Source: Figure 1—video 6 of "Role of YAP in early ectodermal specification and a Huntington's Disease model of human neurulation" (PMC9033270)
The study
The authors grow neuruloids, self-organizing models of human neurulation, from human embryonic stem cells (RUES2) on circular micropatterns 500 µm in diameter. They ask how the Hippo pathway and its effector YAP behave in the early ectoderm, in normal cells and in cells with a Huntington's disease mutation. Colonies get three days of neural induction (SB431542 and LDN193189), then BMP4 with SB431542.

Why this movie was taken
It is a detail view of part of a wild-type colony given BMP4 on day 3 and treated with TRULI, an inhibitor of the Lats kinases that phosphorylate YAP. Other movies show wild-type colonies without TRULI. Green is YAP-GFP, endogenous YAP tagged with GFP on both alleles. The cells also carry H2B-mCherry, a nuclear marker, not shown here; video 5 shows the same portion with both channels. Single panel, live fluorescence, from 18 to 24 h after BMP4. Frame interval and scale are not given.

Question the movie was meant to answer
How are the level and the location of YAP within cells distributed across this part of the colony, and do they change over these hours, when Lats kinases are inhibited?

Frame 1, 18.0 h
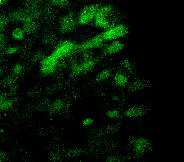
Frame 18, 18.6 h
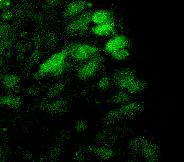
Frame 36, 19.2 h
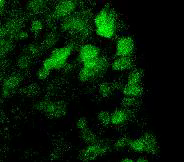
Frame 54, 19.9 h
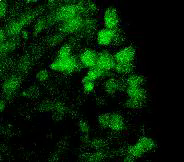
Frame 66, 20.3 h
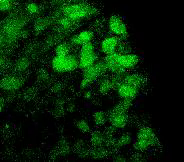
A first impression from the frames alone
Under Lats inhibition YAP mainly changes in abundance, region by region, rather than shifting into nuclei. Seen: YAP-GFP spreads from a few edge cells to most of the margin and to one interior sector, while the next sector stays dark. The notes put the marginal rise at about 2.7-fold with H2B unchanged, and the nuclear-to-surrounding contrast roughly constant. Known: loss of Lats phosphorylation should favour nuclear entry and also protect YAP from degradation. Inference: with Lats blocked, another input (BMP response, fate-dependent YAP transcription, or Lats-independent turnover) may set how much YAP each region holds. Incomplete or uneven TRULI action, or a depth difference, would look similar.

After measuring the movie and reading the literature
YAP amount rises; nuclear share does not clearly
With the Lats kinases inhibited in one filmed colony, the amount of the growth regulator YAP more than doubles over six hours, most at the edge and least in a patchy dim interior, with no consistent increase in the nuclear share; one untreated and one Huntington's colony behave similarly, and the paper already reports most of this.

What could not be tested comes first: no movie lacks BMP4, and there is no local phospho-YAP, mRNA, turnover or depth measurement. The cause is therefore inferred, from one colony per condition.

YAP is normally kept out of the nucleus, and marked for destruction, by Lats phosphorylation. The first reader saw that with Lats inhibited YAP-GFP changed in amount, region by region, rather than moving into nuclei.

The amount does change. Across 29 distinct images YAP-GFP rose 2.6-fold at the margin while H2B fell slightly, and the bright share of the margin grew from 19% to 69%. The lower, dim zone rose 2.9-fold on average from a low, clipped base, but unevenly: 13 of 14 bands of the inner strip rose, one did not, and the dim core gained little. "Stays dark" is fair for that core only. Some image-to-image change is shared by all zones in green alone, so gain or focus contributes.

The nuclear share shows no consistent rise. Per-nucleus ratios went from 2.14 to 1.75 and fell in 4 of 4 brightness bins, but the fall shrinks with a plausible display offset, and a cruder zone measure rose in 2 of 3 zones. The per-nucleus assay is sensitive: misplaced nuclei give about 1.0, and an imposed 15% gain moves 1.69 to 1.89. The brighter nuclei of the dim sector are not less nuclear than others.

None of this is specific to TRULI. One untreated and one Huntington's quadrant also brighten at the edge and have the same dimmer side, 3 of 3 colonies. The detail is a mirrored crop whose dim part lies nearer the colony centre; at matched radius a two-fold difference remains, partly present in the first hours. Three colonies sharing a dim side leaves uneven illumination open.

The paper supplies most of the answer: the edge rise needs BMP4, SMAD1 occupies the YAP gene, and TRULI removes S127 phosphorylation "without altering the dynamics of the protein's concentration". YAP mRNA is higher in D4 epidermis and neural crest than in neural ectoderm. Against a purely Lats-independent level, staining shows more edge YAP with TRULI.

What remains is a caution. The paper says TRULI makes YAP nuclear in edge or most cells, yet brightness-matched ratios at 18-24 h are higher with TRULI in 3 of 5 bins and lower in 2. Three-dimensional ratios in replicate colonies would settle it.

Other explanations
1. Green gain, focus or uneven illumination. For: zones fluctuate together; the same side is dimmer in 3 of 3 colonies. Against: previously dark margin cells light up and CV falls; blots show a D3-D4 rise and immunostaining an edge maximum. As the whole cause of the rise 0.1; as the cause of the dim side 0.25.
2. TRULI acts poorly in the dim sector. For: no local phospho-YAP; TRULI at 10 uM cut pYap only about 30% in retinal organoids. Against: whole-culture pYAP is low; brighter nuclei there are not less nuclear; the same side is dim in WT without drug. 0.1.
3. Stabilisation of YAP by loss of Lats phosphorylation sets the level. For: established link of Lats to YAP degradation; Fig 1E. Against: the rise occurs without TRULI; D4 blot total is not higher with TRULI (1.7 vs 2.2, one value each), although the lower band is (1.8 vs 1.1). As the main cause 0.1; as an addition, open.
4. A nuclear shift hidden by out-of-focus light. For: zone-mask ratios rose in upper and lower zones; projection not stated for the movies. Against: brightness-matched nuclei fall in 4 of 4 bins. 0.25; compatible with the main explanation.

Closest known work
Nearest: PMC9033270 (source, opened). Same: BMP4-driven rise in YAP level, with dynamics unaltered by TRULI. Differs: claims nuclear gain with TRULI, gives no N/C time course at D4. What is left as new: only the unproven point that edge N/C is alike with and without TRULI at 18-24 h, and the patchiness along the circumference.
PMC9282237 (opened, excerpts): TRULI and a derivative; 10 uM TRULI cut pYap about 30% in retinal organoids; no neuruloids or BMP4.
PMC8767199 (opened, excerpts): endogenous YAP reporter in mouse embryos; dominant-negative LATS2 makes YAP nuclear; no BMP4 or abundance pattern.
PMC7486942 (abstract only): live native YAP localization resets.
PMC6889282 (abstract only): beta-TrCP and YAP stability in cancer cells.

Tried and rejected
- "Rises everywhere": dropped; 1 of 14 bands shows no rise.
- "Dim zone does not respond": dropped for the zone mean (2.9x), kept for the small absolute gain in its core.
- A TRULI-specific pattern: dropped; WT and HD quadrants show it.
- A real fall in N/C: not relied on; offset- and threshold-sensitive, and the zone-mask method disagrees in 2 of 3 zones.
- Higher early N/ring in WT than TRULI (2.3-3.0 vs 1.6-1.9): not relied on; few bright WT cells and zero-clipping. It goes against a simple "TRULI makes YAP nuclear" reading and is reported for that reason.
- HD radius filters in checks were invalid; redone with a fixed radius in a check (nuclear/ring 1.63 to 1.29).
- Loss of focus as the sole cause of the dim sector: H2B local contrast is similar (0.256 vs 0.267 early, 0.242 vs 0.287 late); depth not excluded.

